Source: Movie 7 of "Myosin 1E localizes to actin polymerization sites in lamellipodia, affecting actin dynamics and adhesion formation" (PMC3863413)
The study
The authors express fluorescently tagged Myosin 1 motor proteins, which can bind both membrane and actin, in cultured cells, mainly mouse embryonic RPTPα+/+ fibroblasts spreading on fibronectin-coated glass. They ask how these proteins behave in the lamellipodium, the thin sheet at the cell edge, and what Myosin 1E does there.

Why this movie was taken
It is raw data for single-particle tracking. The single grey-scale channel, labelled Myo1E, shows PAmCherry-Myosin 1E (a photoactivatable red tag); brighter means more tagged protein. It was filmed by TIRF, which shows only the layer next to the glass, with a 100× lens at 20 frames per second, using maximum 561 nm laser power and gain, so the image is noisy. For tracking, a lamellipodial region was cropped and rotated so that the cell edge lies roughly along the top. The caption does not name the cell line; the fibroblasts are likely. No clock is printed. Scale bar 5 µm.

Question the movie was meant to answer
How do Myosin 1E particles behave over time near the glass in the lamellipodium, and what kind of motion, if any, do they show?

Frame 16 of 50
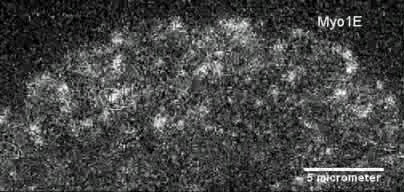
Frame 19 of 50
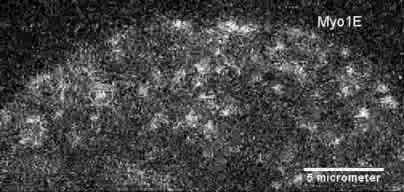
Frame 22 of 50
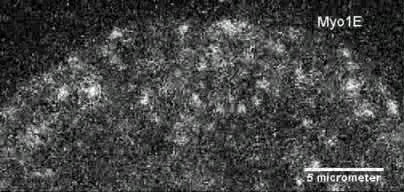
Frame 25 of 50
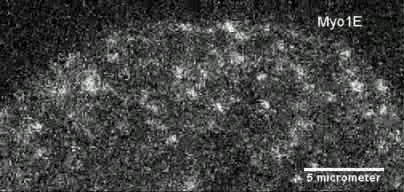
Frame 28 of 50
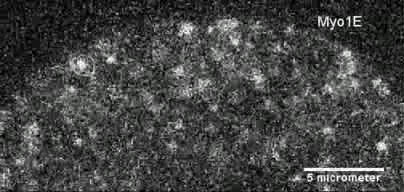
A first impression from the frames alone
A bright Myosin 1E punctum apparently runs to the lamellipodial margin at micrometres per second, then stops there. Seen: the outlined signal first travels mostly along the flank, then turns outward. It ends near the margin at frames 29-31 and stays within about 0.3 µm. The earlier notes measured about 3.4 µm net in 0.75 s, roughly 4.5 µm/s. Actin retrograde flow would carry it the other way. Established: this is far faster than typical single-headed myosin-1 stepping, and fast even for diffusion of membrane-bound myosin. Inference: Myosin 1E could be delivered quickly to the edge and retained there, for example as an oligomer, on a moving membrane carrier, or by biased diffusion with capture. Weak links: the punctum is indistinct around frame 17, when another spot lies more than 1 µm behind the path. It steps backward at frames 23-24 and smears at frame 27. It was also chosen from many particles.

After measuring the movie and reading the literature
One myosin spot's dash to cell edge
One ringed spot of Myosin 1E can be followed about 3 µm to the cell edge in roughly half a second, but it does not clearly stop there, simulated random motion in an equally crowded movie often gives as good a run, and the source paper already claims fast motion from this movie.

The authors filmed tagged Myosin 1E at the glass surface of spreading cells to ask whether it travels. The first reader singled out one bright spot that seems to race to the edge and stop. The test that matters, comparison with diffusion at the same crowding, came out against calling it special: simulated diffusing spots produced an equally good run in 12-29% of movies.

What is seen is one run in one movie. A compact signal, encircled by a drawn marker for most of frames 15-29, goes from 3.7 to 0.8 µm inside the margin: 3.24 µm net in 0.75 s. The more secure part is frames 18-29, 2.96 µm at 5.4 µm/s. Before it, frame 17 shows only a weak peak on the path while a brighter spot sits behind; frame 27 is a smear, followed by a 0.69 µm jump. The first half runs along the edge.

The stop is not supported. For a few frames the signal stays within half a micrometre, then it is 1.4 µm from the edge again, moving like the paper's free membrane marker.

Several results favour a real run. Random step directions give p = 0.0005 for frames 18-29, before selection. Only 1.3% of frame-shuffled movies match its score. If identity was never lost and the paper's diffusion coefficient holds, such a run has a 1-5% chance. Others do not. Across 2,033 links there is no outward bias (-0.02 ± 0.07 µm/s), and two tracks went far outward against one inward; injected fast runs were mostly found, so such runs are uncommon. A few slower ones could be missed.

I conclude that a membrane-associated cluster diffused fast, perhaps with a mistaken join, and was noticed because its path was straight (about 70%). A directed run is possible (about 17%). Mechanism, oligomer state and cargo are untested.

The source paper already claims the biology: 12 of 34 tracks from this movie active at about 2.26 µm/s (Fig. 3), tip accumulation two seconds after photoactivation 4 µm back (Figs 1 and S2), and transport to the edge. Its rules discard speeds above 10 µm/s, which three steps here exceed. A Myosin 10 study warns that short random walks can look directed by chance. The Myosin 1G movie gave too few tracks to compare. What remains new is one path that chance can explain.

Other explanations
A. Genuine directed run of an oligomer (the authors' view), about 17%. For: alpha 1.58, step correlation 0.60, clean outward leg 24-29, 1-5% fixed-identity chance at the paper's D; the authors class 12 of 34 tracks as active. Against: 4-5 µm/s is twice their mean 2.26 and about 100 times the 0.05 µm/s in vitro rate they cite; three steps exceed their own 10 µm/s cut-off; first half lateral; 2 outward versus 1 inward.
B. Wholly different blinking puncta joined together, about 10%. For: about 62 detections per frame, weak frame 17, smear at 27. Against: small smooth steps of a bright signal in 18-26; only 1.3% of shuffled movies match.
C. Vesicle or other membrane carrier, about 3%. Speed would fit organelle transport (established knowledge); no marker in the movie, untested.
D. Drift of the whole field: rejected; mean radial and tangential motion of all spots is about zero.

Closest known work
Nearest: PMC3863413 (source, opened): same movie, same claim of fast active Myo1E motion and tip delivery; differs in showing no single run, no direction statistics, no stop at the edge. Left as new: only the description of one path, which chance can explain.
PMC5077179 (Myosin 10, opened): TIRF tracking, membrane diffusion about 0.2 µm²/s and directed 1.4 µm/s motion in filopodia; warns that short Brownian walks "will sometimes appear to be highly directed, just by chance". Differs: another myosin, filopodia.
PMC6425032 (Myo1e/1f in phagocytosis) and PMC4860596 (membrane-bound Myo1c): search openings only, not opened.

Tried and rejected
Strict linking (8-14 px) never returned the whole 14-29 path; one-frame gaps recovered 16-27 skipping 17, but with gaps shuffled movies gave as many long displacements as the real movie for most settings. At 3-sd detection no full outward chain exists. The first, image-level diffusion simulation was poorly calibrated (37 versus 62 spots per frame) and is replaced by the detection-level one. Myosin 1G comparison: too few tracks. Field drift: rejected. Not possible: raw uncompressed data, mutants, inhibitors, sparser labelling.

